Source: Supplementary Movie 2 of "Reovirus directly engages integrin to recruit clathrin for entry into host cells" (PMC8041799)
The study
The authors use atomic force microscopy and confocal imaging to test whether reovirus interacts with β1 integrin, and whether this has any role in clathrin behaviour at the cell surface.

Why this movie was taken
It is one condition in a set testing clathrin around virus-coated beads. A 400 nm gold nanoparticle carrying T3SA+ reovirus virions is held by a hollow cantilever (FluidFM) against a living CHO cell expressing JAM-A and BFP-tagged clathrin light chain, in 2 mM Mn2+. Here the integrin-binding peptide cRGD is present. Red: Alexa 647-labelled virus on the nanoparticle. Green: clathrin (BFP, recoloured). Panels are unlabelled; by colour, top left is virus, top right clathrin, bottom right the merge, bottom left empty. Stated frame time 1.01 s, about 10 min in total, played about 16x; many file frames are duplicates, so the true interval is unsure. No clock or scale bar. The authors correct their measurements for photobleaching.

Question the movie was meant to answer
With cRGD present, does the clathrin signal around the virus-coated nanoparticle change over time relative to the rest of the cell?

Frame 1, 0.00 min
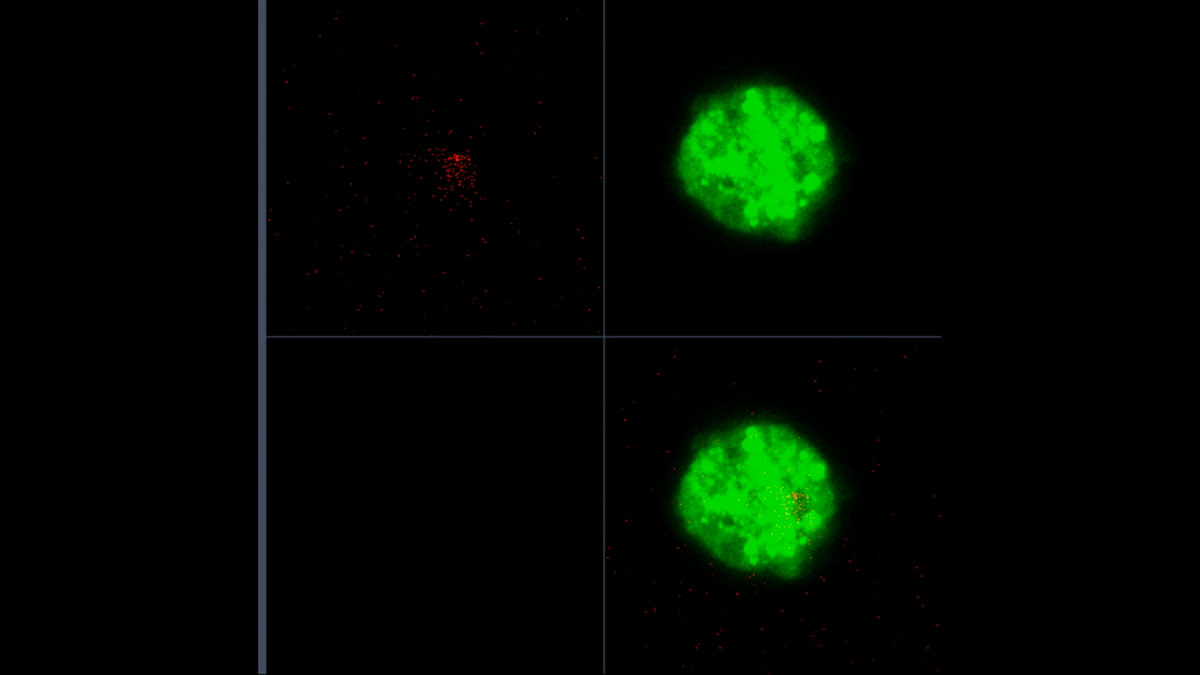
A living CHO cell is being offered reovirus at one chosen spot, to test whether β1 integrin links virus binding to clathrin. From other work, the virion's σ1 fibre attaches to sialic acid (T3SA+) and JAM-A, while the λ2 protein, which carries RGD and KGE motifs, binds β1 integrin in some cell types (PMC11898697), whose tail can recruit endocytic adaptors. Clathrin triskelia then assemble on those adaptors, building coats that bend membrane inward. Mn2+ shifts integrins toward their high-affinity state, but cRGD occupies the RGD-binding site, so JAM-A and sialic acid should still hold the virus while integrin signalling is impaired. If integrin drives recruitment, clathrin should build up little here.

At the start, the cell is rounded, and its tagged clathrin light chain fills the cytoplasm and large bright masses, probably Golgi and endosomal pools plus overexpressed protein. The virus forms a sparse cluster off-centre over the cell, beside the main clathrin mass and overlapping a small clathrin-poor patch; isolated specks elsewhere are probably stray light and detector noise. No clathrin focus or ring marks the virus yet. This is the baseline, though over a fifth of the cell is saturated, so gains in its brightest masses would be hidden. One optical view cannot confirm membrane contact.

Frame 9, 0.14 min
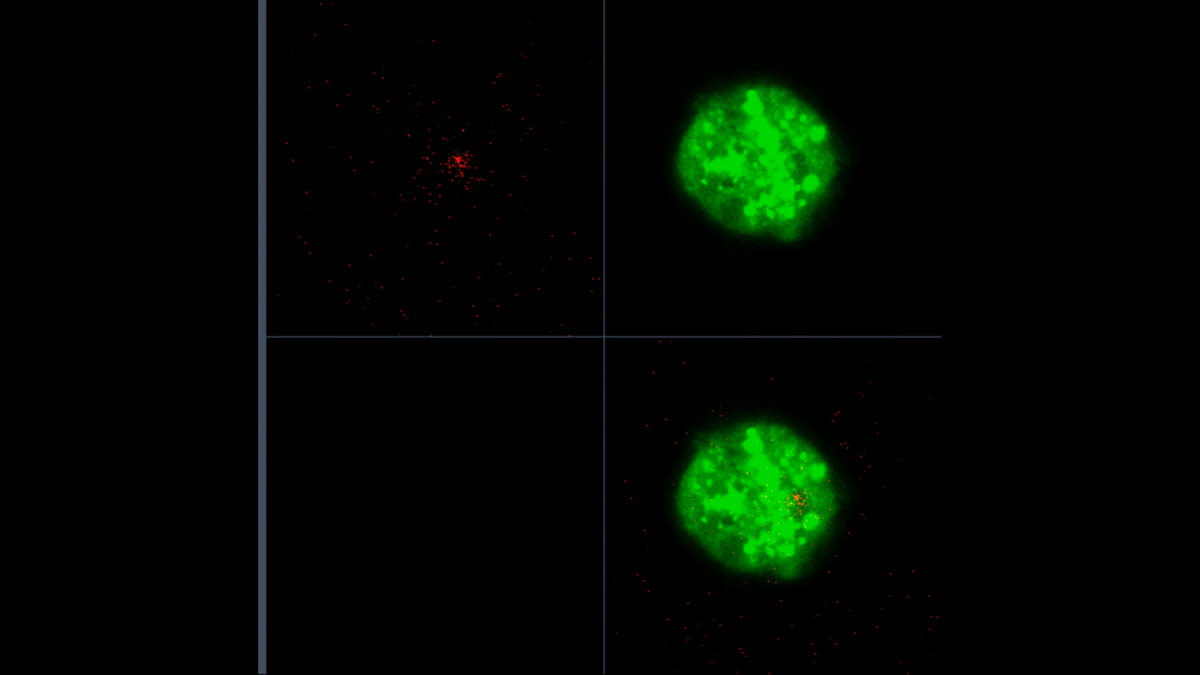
The tagged clathrin stays where it was, and its fluorescence fades across the whole cell. The diffuse cytoplasmic signal drops steadily, and the broad central mass resolves into separate bodies that keep their positions. A cell could not degrade or export this much clathrin within seconds, and redistribution should brighten some other region, so BFP photobleaching is the likely cause. This supports the earlier suspicion of saturation: the apparent break-up is probably pre-existing compartments emerging as the signal falls below the display ceiling, not Golgi or endosomes fragmenting.

The virus stays over the same clathrin-poor patch, as expected for particles held by the cantilever, so its stability alone does not prove receptor binding. Its apparent tightening is within the flicker of so few photons. No clathrin ring or focus forms around it. That fits blocked integrin recruitment, but it is too early to count: in other cells, coats typically take tens of seconds to mature. Any later recruitment must be judged against this cell-wide fading.

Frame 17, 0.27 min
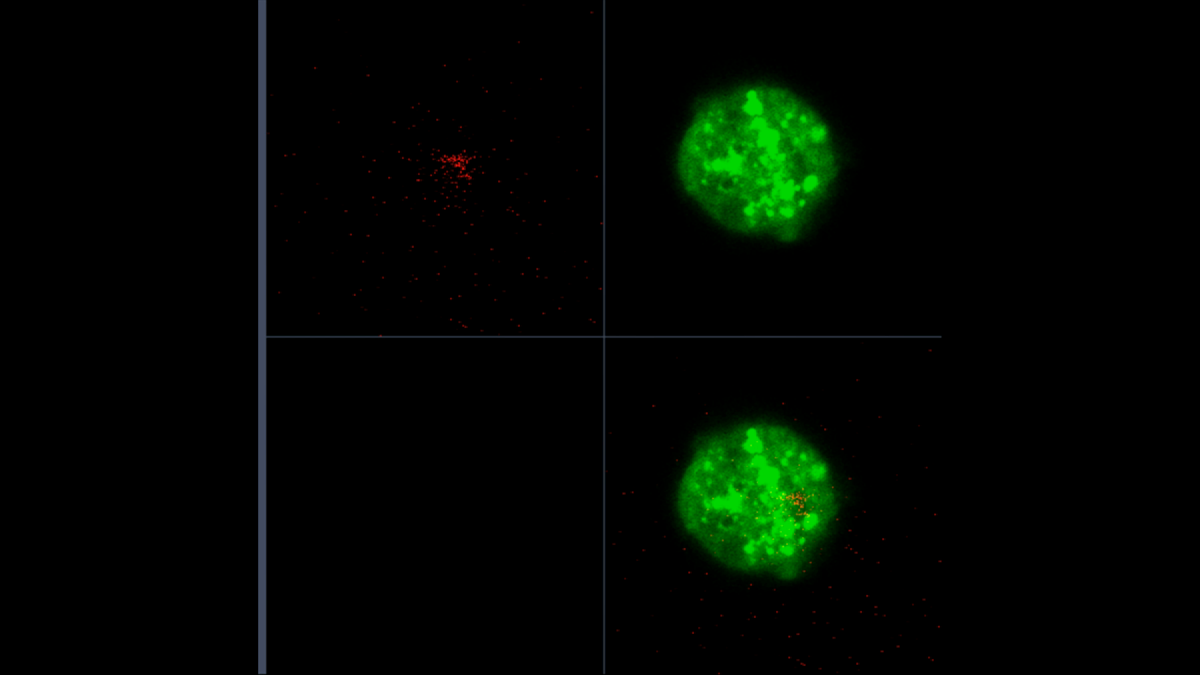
The clathrin pools hold their arrangement while the tagged protein keeps fading, so the cell shows no sign of shifting clathrin toward the virus. The loss is gradual and cell-wide, with the dimmer cytoplasm now at roughly 70% of its starting signal, and the central mass separates further into rounded bodies at fixed positions, supporting the earlier reading of bleaching plus unmasking of saturated compartments. Such stable, bright bodies are far larger than single coated pits, so they are probably Golgi, endosomal or overexpressed clathrin pools, which could hide a small coat at the membrane.

The virus remains at the same site, its outline changing only within frame-to-frame flicker, and no clathrin focus or ring develops there. This is what impaired integrin-dependent recruitment would look like, but slow recruitment or poor contact would look the same. Only about 16 seconds have passed, less than a coated pit usually takes to mature in other cells, and the uniform loss without gain elsewhere remains the better evidence for bleaching.

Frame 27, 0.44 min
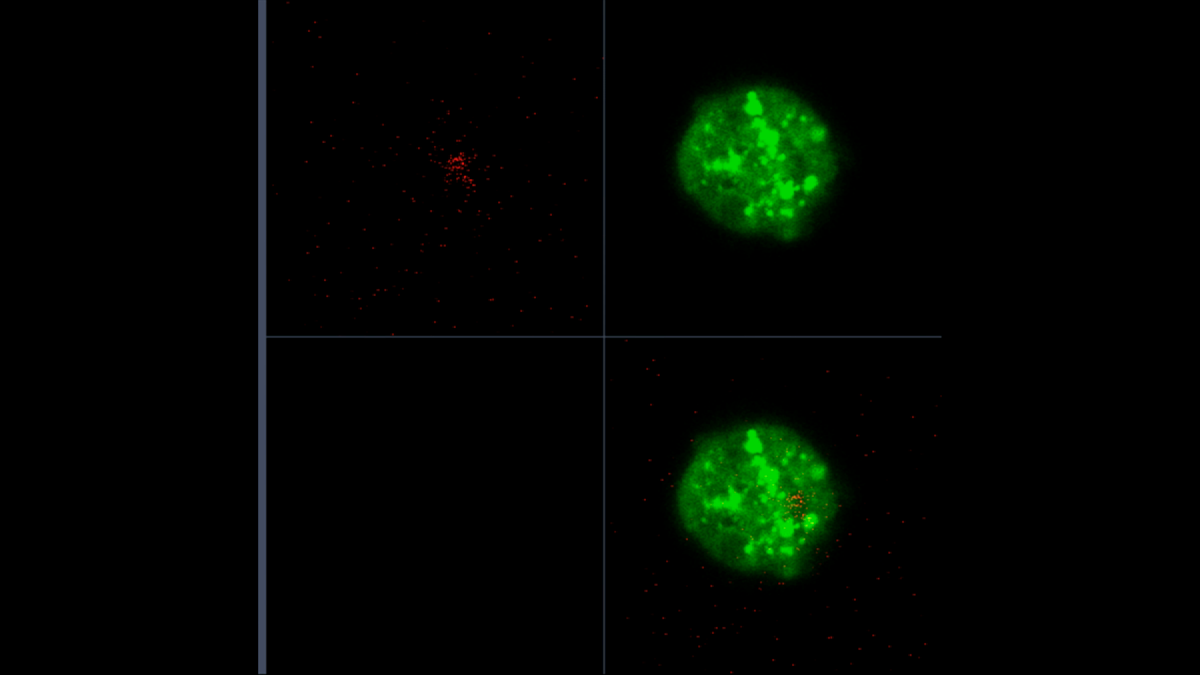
The cell still does not concentrate clathrin at the virus, and its existing clathrin pools simply dim in place. The tagged light chain declines gradually in both the cytoplasm and the large bodies. The bridges between bodies near the virus drop away first, leaving rounder, separate pools at unchanged positions. Bleaching still explains this best: the dimmer material between bodies falls below saturation sooner, whereas real fragmentation should displace some pieces.

The patch under the virus dims along with the surrounding cytoplasm, staying darker than its surroundings with no lasting ring or focus. Points where virus overlaps the neighbouring clathrin body come and go with photon flicker, and that body was already there, so the overlap is not evidence of recruitment. This remains consistent with cRGD impairing an integrin-to-clathrin link, but not proof: a modest coat could be masked by the fading. In other mammalian cells a coated pit lives about a minute (PMC2731173), so at 26 seconds the cell may not yet have had time to build a mature one.

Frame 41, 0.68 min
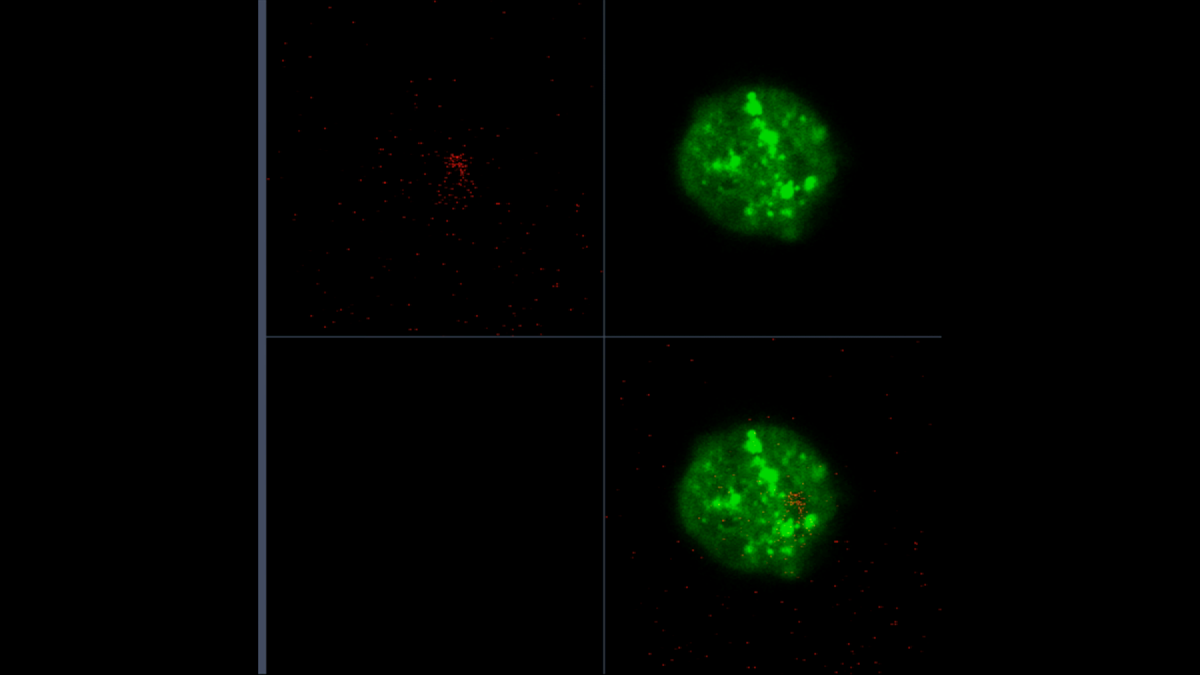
The cell is still not building a visible clathrin coat at the virus, and its tagged clathrin continues to lose fluorescence everywhere; the dimmer cytoplasm now keeps only about half its starting signal. The cytoplasm dims together with the large bodies, which look smaller as their fainter edges fade but keep their places and neighbours. This fits continued bleaching. Their lack of movement also bears on what they are: in other cells, many endosomes travel along microtubules within tens of seconds, so these fixed masses are more likely Golgi-associated clathrin or clusters of overexpressed protein.

The virus stays over the same clathrin-poor patch. Its signal trails toward the neighbouring clathrin body, as a similar trail did earlier in the interval. The recurrence in one place suggests a weak, fixed source, probably light from the probe tip sampled by few photons, rather than virus entering the cell. With no local gain against the fading, the result remains compatible with cRGD blocking integrin-dependent recruitment. A small change would show only in the ratio of clathrin at the virus to the rest of the cell.

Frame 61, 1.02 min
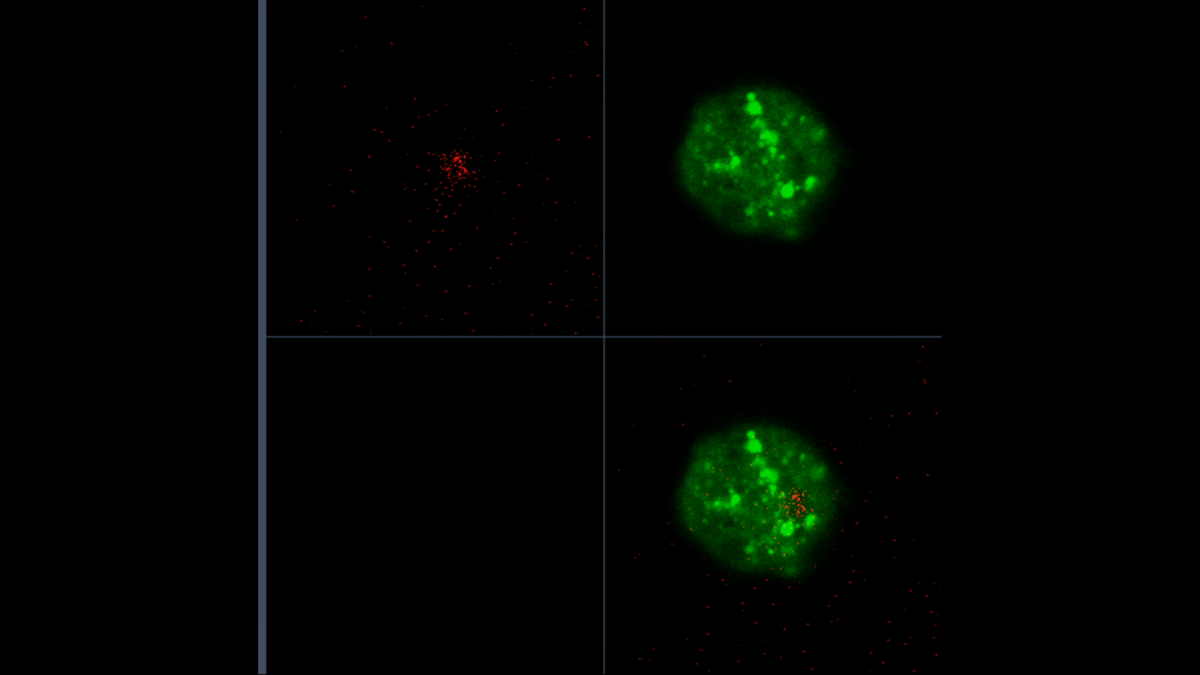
The cell still shows no net gathering of clathrin at the virus. Its tagged light chain keeps dimming in the cytoplasm and the large bodies alike, and the fainter material around the bodies beside the virus drops away while their centres stay put. The virus signal does not fade in parallel, and the small clathrin bodies remain sharp, so focal drift or the cell pulling away is an unlikely cause. Bleaching of BFP remains the better explanation, since Alexa 647 is a separate dye excited at another wavelength.

The virus stands out more clearly in the merge because the clathrin signal beneath it has weakened; its own signal is steady apart from flicker. The trail toward the neighbouring body happens to be sparse now, but with so few photons per frame this does not mean that its source has moved, and it gives no evidence of uptake. The absence of a ring or focus after a full minute, about one coated-pit lifetime in other cells, still fits cRGD limiting integrin-dependent recruitment, but only comparison with untreated cells could attribute it to cRGD.

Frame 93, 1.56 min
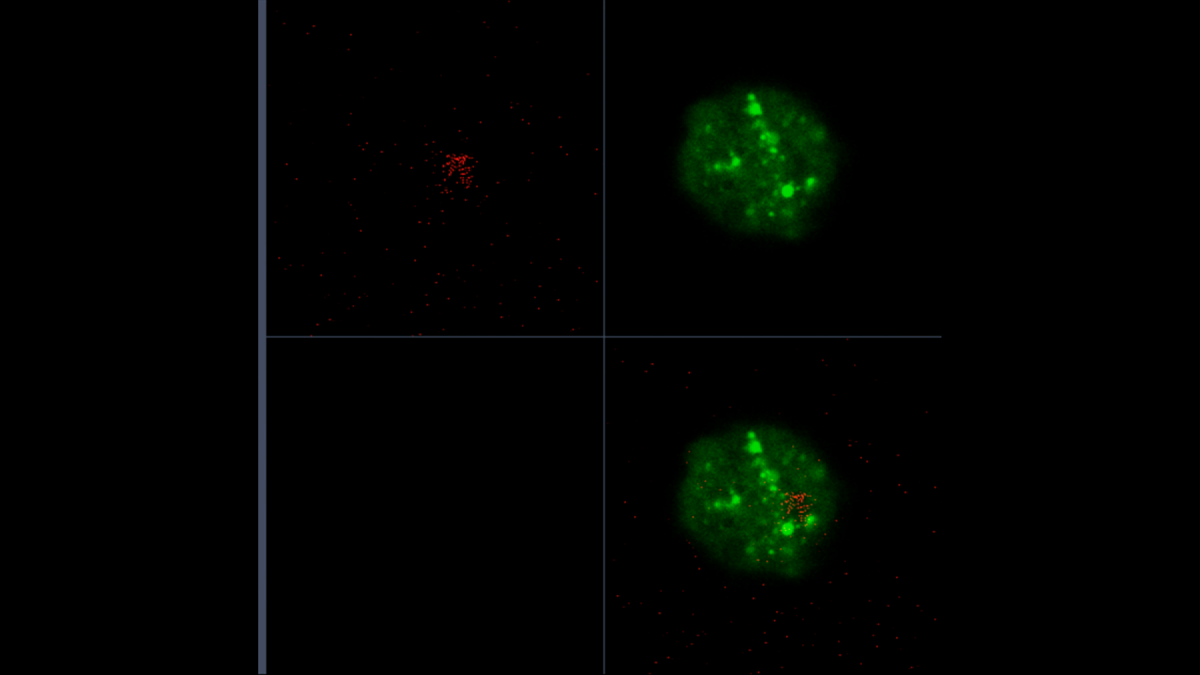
The cell keeps its clathrin where it was, with no gathering at the virus, and the tagged light chain goes on fading in the cytoplasm and most large bodies. The body beside the virus stays brighter than the rest, but it was already there and lies mostly outside the virus signal. It is still saturated, so a gain there would be hidden, and its lag probably means that it began furthest above saturation. At about 1.2 min the margin away from the virus pushes out slightly into a shallow shoulder, a small shape change that shows the cell is still active.

The virus signal holds its place. Its bright head is compact, and the wider spread comes from two faint arms that recur in the same places, so much of its apparent breadth probably reflects light from the hollow probe tip rather than a coat of virus or a particle far out of focus. The height of the imaged plane relative to the contacted membrane remains unknown. A small coat could still be missed, so the lack of a visible ring fits cRGD blocking integrin-dependent recruitment without proving it.

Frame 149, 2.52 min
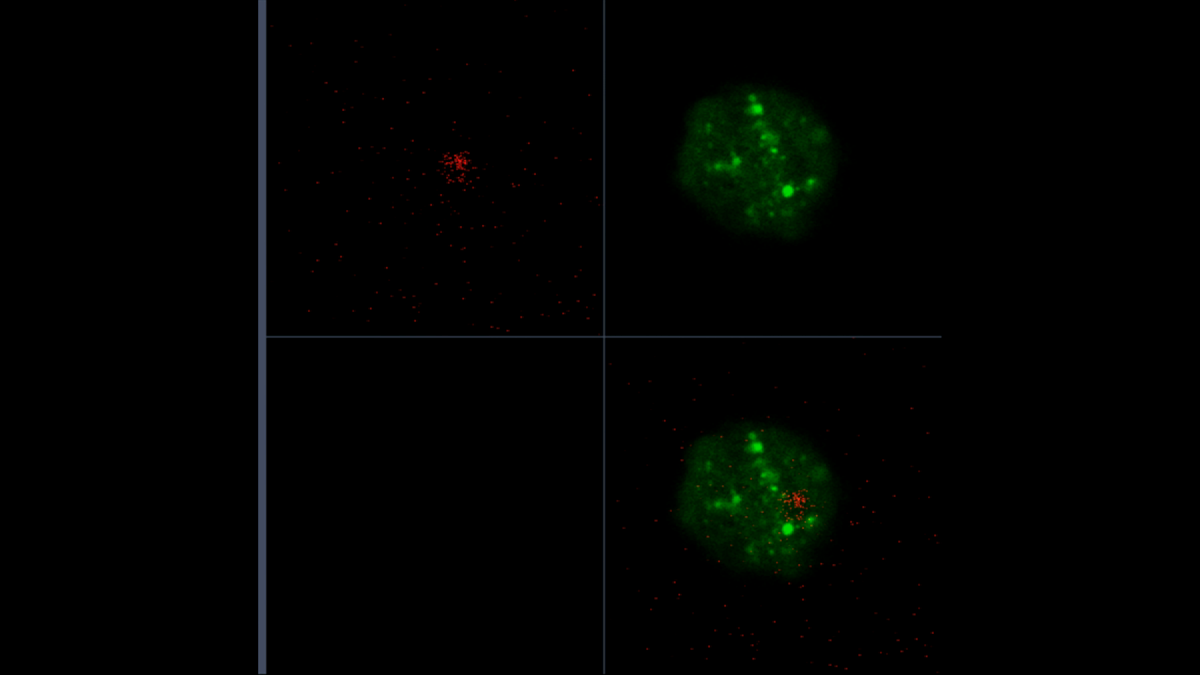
The cell still gathers no visible clathrin at the virus, and its tagged light chain fades without a sudden step. The cytoplasm and most compartments dim in place, including the small clathrin body just beyond the virus, which argues against a local supply reaching this area. Only the round body beside it stays near full brightness. It is only just coming off saturation, so a modest gain would be invisible, but its unchanged position and lack of growth make pre-existing clathrin the likelier explanation.

The virus holds its site, its spread varying only with flicker. The cell has now had about two and a half minutes, longer than the minute or so that coated pits usually last in other cells (PMC2731173), so the missing focus or ring begins to count. The patch under the virus keeps only about 70% of the clathrin signal immediately around it, just as it did a minute earlier, so it shows no local gain either. It fits cRGD limiting integrin-dependent recruitment, though a small coat outside the imaged plane could still escape notice.

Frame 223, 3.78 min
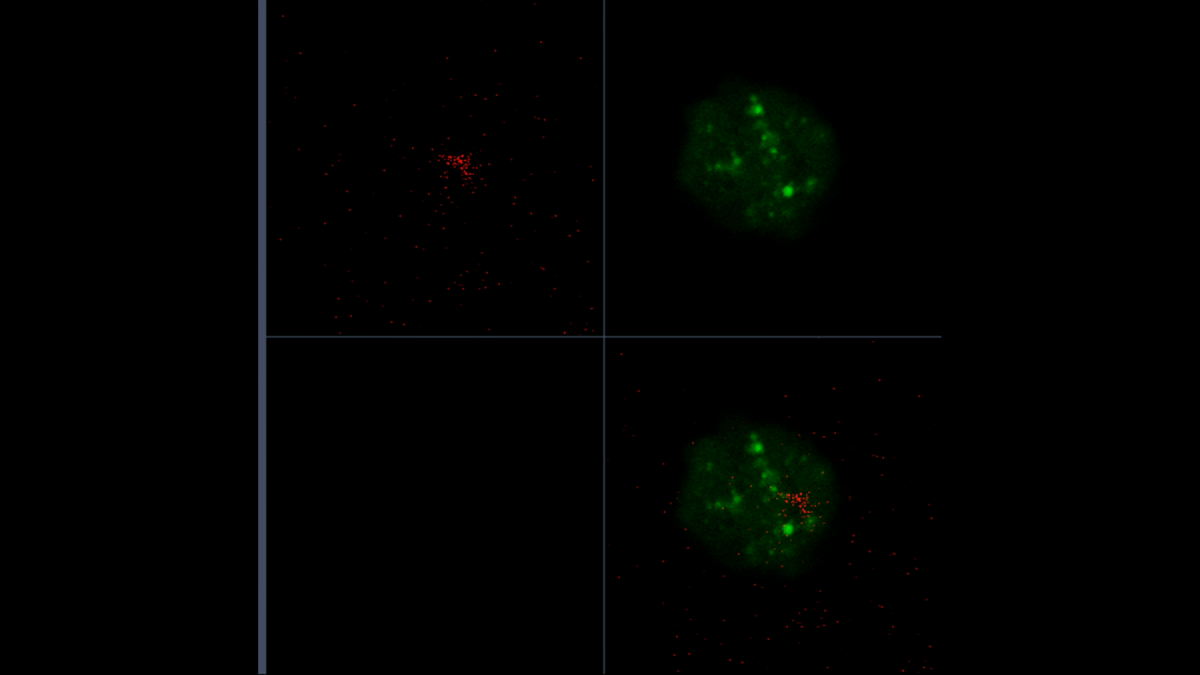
The cell still builds no visible clathrin focus or ring at the virus, and its tagged light chain keeps fading in the cytoplasm and compartments. The round body beside the virus, the last to stay near full brightness, now dims and looks smaller without moving. This supports the view that it had been held at the display ceiling by pre-existing clathrin, and makes a large hidden gain there unlikely. The virus signal at times reaches the smaller neighbouring body, but along the same fixed path as before, so nothing is advancing.

The cell margin does change. At about 3 min, on the side away from the virus, a faint lobe of clathrin-containing cytoplasm pushes out within half a minute and then persists while the rest dims; about half a minute later a smaller bulge appears further along the same margin. This speed and shape suggest blebs or shallow protrusions, where cytoplasm fills a patch of membrane loosened from its cortex, though no membrane or actin marker tests that. Neither has a visible link to the virus.

The longer wait without recruitment strengthens the fit with cRGD limiting an integrin-to-clathrin link, but attribution still needs a bleaching-corrected ratio and an untreated comparison.

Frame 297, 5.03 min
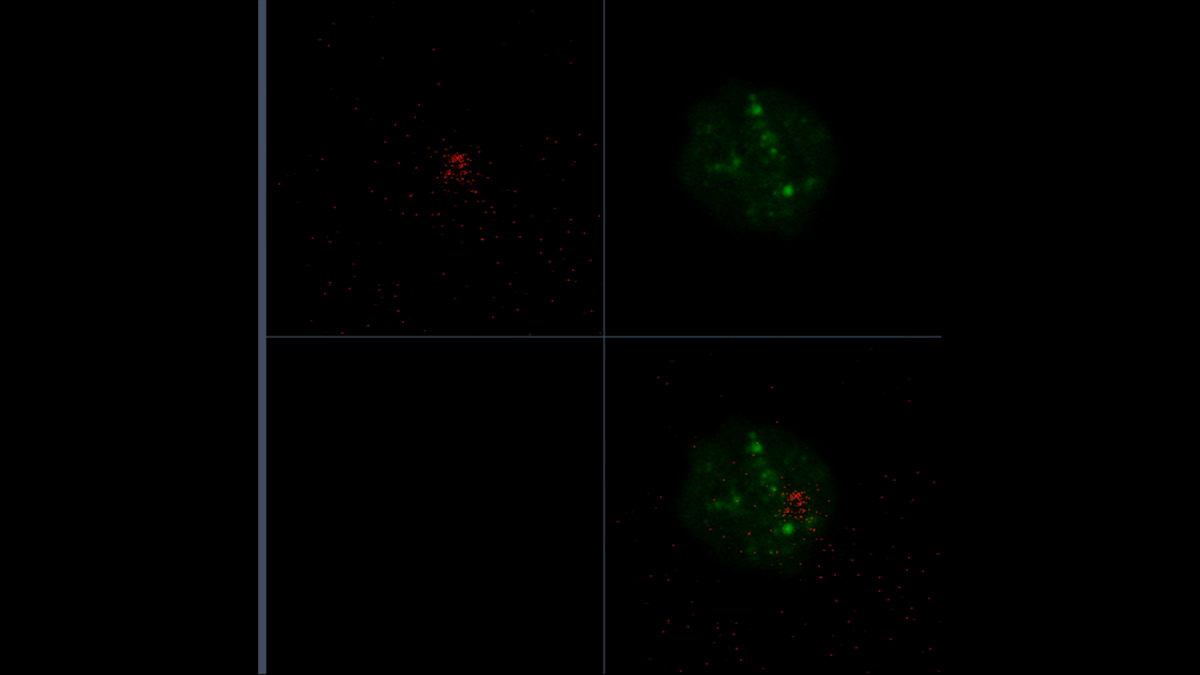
The cell still sends no visible clathrin to the virus, and the tagged light chain keeps fading in the cytoplasm and compartments together. The round body beside the virus is now clearly dimmer and no longer looks saturated, so the display ceiling can hardly hide a new gain there; over this interval it and the large body near the far margin dim in proportion, as bleaching predicts. The other compartments keep their positions and neighbours. After five minutes this stillness makes moving endosomes less likely and favours Golgi-associated clathrin or overexpressed clusters.

The virus remains over the clathrin-poor patch, its outline still flickering, and no rim or focus emerges as the background weakens. The lobe on the far margin grows no further, while the smaller bulge beside it flattens again within about a minute and a half of appearing, as a bleb does when its cortex rebuilds. Neither forms around the particle, so the cell shows no spreading or engulfing response.

This continues to fit cRGD limiting integrin-dependent recruitment. However, bleaching also reduces the pool of visible clathrin: a coat built now would include many dark molecules, so late recruitment would be harder to see, and only the local-to-cell ratio can test for it.

